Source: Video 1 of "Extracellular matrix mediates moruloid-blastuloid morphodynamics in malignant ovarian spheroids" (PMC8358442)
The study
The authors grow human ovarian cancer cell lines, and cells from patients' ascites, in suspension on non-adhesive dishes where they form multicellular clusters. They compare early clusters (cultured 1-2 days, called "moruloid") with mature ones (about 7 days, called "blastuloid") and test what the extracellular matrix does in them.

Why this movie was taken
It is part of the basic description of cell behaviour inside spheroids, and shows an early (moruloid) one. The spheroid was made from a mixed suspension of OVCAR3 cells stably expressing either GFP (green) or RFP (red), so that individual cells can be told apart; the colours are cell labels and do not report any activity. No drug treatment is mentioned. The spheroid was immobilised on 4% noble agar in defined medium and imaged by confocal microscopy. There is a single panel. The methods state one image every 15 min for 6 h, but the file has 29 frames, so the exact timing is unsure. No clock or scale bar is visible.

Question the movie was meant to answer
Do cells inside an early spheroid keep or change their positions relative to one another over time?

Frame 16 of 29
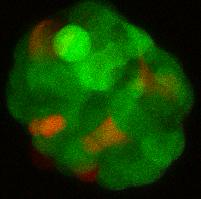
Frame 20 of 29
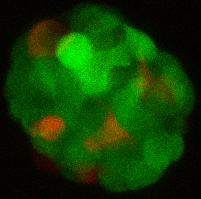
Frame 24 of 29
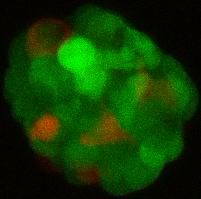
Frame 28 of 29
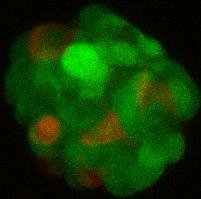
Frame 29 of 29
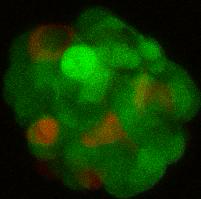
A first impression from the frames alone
An RFP cell hollows into a signet-ring shell around a rounded, nearly RFP-free interior. Seen: the cell is a filled dome up to about frame 13. Its interior then loses RFP while the outer rim stays, and by frames 21-22 a thin RFP line almost closes around a rounded, weakly GFP-positive centre about the size of a cell. The RFP is uneven: thick on the deeper side, thin next to the outside and the sphere. It persists to frame 29, so it is not a brief vesicle. Established: a host cell in a cell-in-cell structure, or a cell with one giant vacuole, typically keeps its cytoplasm as such a crescent. Inference: the RFP cell is wrapping a dim GFP cell, inflating a vacuole (possibly an early private lumen), or being sectioned at a new depth over a neighbour. GFP in the centre does not clearly rise as RFP falls, so capture of a GFP cell is not shown.

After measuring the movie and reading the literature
One red tumour cell becomes a hollow ring
In one young ovarian cancer cell cluster, one of four red-labelled cells measured turns from a solid patch into a ring around a dim interior, but a single optical slice cannot tell whether that interior is a pocket of fluid, a swallowed dim cell, or nothing enclosed at all.

Limits first. This is one cell in one spheroid, seen in one optical plane. Whether anything is enclosed, and what fills it, cannot be tested here: that needs z-stacks, a nuclear or membrane dye, and a fluid tracer.

What is seen. A red OVCAR3 cell at the surface of an early mixed spheroid begins as a solid patch and ends as a ring. Its centre falls from 90 grey levels at frame 4 to 34 at frame 29 while the rim stays near 44-51. A fully enclosed dim basin is present in all nine frames 21-29. The same test is flat in the other three red cells, so the count is 1 of 4. Those cells lose similar total red to bleaching yet stay filled. The first reader's observation holds, with two corrections: the interior keeps some red, about 17-20 against 4-5 outside, and its weak green is not above local background.

What the interior might be. Hole green is 35-43, below the darkest 5% of red-free tissue at equal depth, so an ordinary green cell is unlikely there and the bright neighbouring sphere is excluded. The opening first faces a cleft dark in both colours, then closes. I lean, at about 40%, to a fluid pocket: a vacuole or a roofed-over cleft.

What speaks against this. On its outer sides the hole is greener than the red wall. Most of that is the normal fall of green at the spheroid edge, which the same cell shows while still filled, but a few grey levels in frames 26-28 and a green minimum at one side of the wall remain unexplained. The hole is also greener than the open cleft, and the red-green test changes sign between frames. A dim inner cell therefore stays possible, about 18%. The cell moves about 20 pixels as its neighbour slides past, with visible depth overlap, so a tilted bowl enclosing nothing stays nearly as likely as fluid, about 36%.

Other movies. Neither of the two opened shows a single cell hollowing. Video 2 shows two red-walled, green-poor cavities that shrink or collapse by frame 8, probably multicellular; Video 7 shows whole-spheroid lumens.

Literature. The source paper outlines this cell only as a moving object. The nearest result I opened is the giant vacuole of detached epithelial cells (PMC11542918); entosis in ovarian cancer spheroids (PMC10091871) and fluid-driven lumens in this system (PMC12590526) are also known. At most this is a new case of one of these.

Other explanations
1. SECTIONING OR DRAPING, about 36%: a bowl-shaped RFP cell tilts or moves in z and nothing is enclosed. For: one plane; the cell's centroid moves from row 62, column 54 to about row 40, column 48 as the GFP sphere slides past, and red-green depth overlap is visible; spheroid area grows 10%; soft, slow change; residual red. Against: ordinary GFP tissue does not show through the hole; 0 of 3 other RFP cells do this. Not excluded.

2. CELL-IN-CELL, about 18%: For: cell-sized hole in a crescent; faint green asymmetry described above; entosis occurs in ovarian cancer spheroids. Against: no rise to ordinary GFP level; the green profile by depth is nearly the same before and after. The within-cell red-green test is mixed: r = -0.19, -0.08 and -0.09 in frames 24, 25 and 23 (slightly greener hole), 0 in frames 22 and 26, +0.19 to +0.33 in frames 27-29 (less green hole); synthetic additions of 20-30 levels are recovered in frames 24-29 but not 22-23. A dim GFP or unlabelled occupant is not excluded. The bright sphere as occupant is excluded (hole 37-40, sphere over 200).

3. NUCLEUS WITHOUT RFP, OR A DYING, SWELLING CELL, about 5%: the cell was filled for 13 frames; 0 of 3 other RFP cells show a hole. No viability marker, so death is untested.

4. BLEACHING, COMPRESSION OR SCALING, about 1%: loss is centre-only, and the same test is flat in 3 of 3 control cells.

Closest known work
NEAREST: PMC11542918 (opened). Suspended MCF-10A cells form one giant vacuole filling most of the cell, without an inner cell. SAME: detached single epithelial cell, signet-like, within hours. DIFFERS: mainly after actin disruption, only occasional without; made by fusion of many small vacuoles; no ovarian line in the passages read. LEFT AS NEW, if the hole is real in 3D: such a compartment arising untreated in an OVCAR3 cell inside a spheroid, opening beside a surface cleft.

PMC10091871 (opened): entosis in ovarian cancer patient spheroids, patient cells by time-lapse and OVCAR8. SAME: disease, non-adherent culture. DIFFERS: an inner cell is seen there, none here.

PMC12590526 (opened): same moruloid-blastuloid system; lumens take fluid from outside and collapse. DIFFERS: multicellular lumens.

PMC11949850 (opened): OVCAR-3 moruloids given basement membrane develop microlumina. DIFFERS: phase contrast, added matrix, no cell-level origin.

PMC10669708 (abstract only): engulfing senescent cancer cells keep a seemingly empty vacuole. PMC10907354, PMC7563411 (abstracts only): entosis reviews.

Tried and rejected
- Red-green regression inside the cell: sign changes between frames, insensitive in frames 22-23; reported as mixed.
- Hole green against wall green by direction: hole greener on the outer sides, which looked like a green content until the edge fall-off was measured in the same cell while still filled. The small remainder is kept as evidence against the fluid reading.
- First hole finder met its search-box edge in frames 19-21; not used there.
- A possible transient ring in a GFP cell at lower right, seen by eye in frames 8-16: my score found none and ran to its box edge, so it counts neither way.
- The lobe of the bright GFP sphere pressed on the RFP cell in frames 9-11 is gone by frame 12; capture of it is not supported.
- Sizes are left in pixels: the Fig S8 bar implies an implausibly large cell.

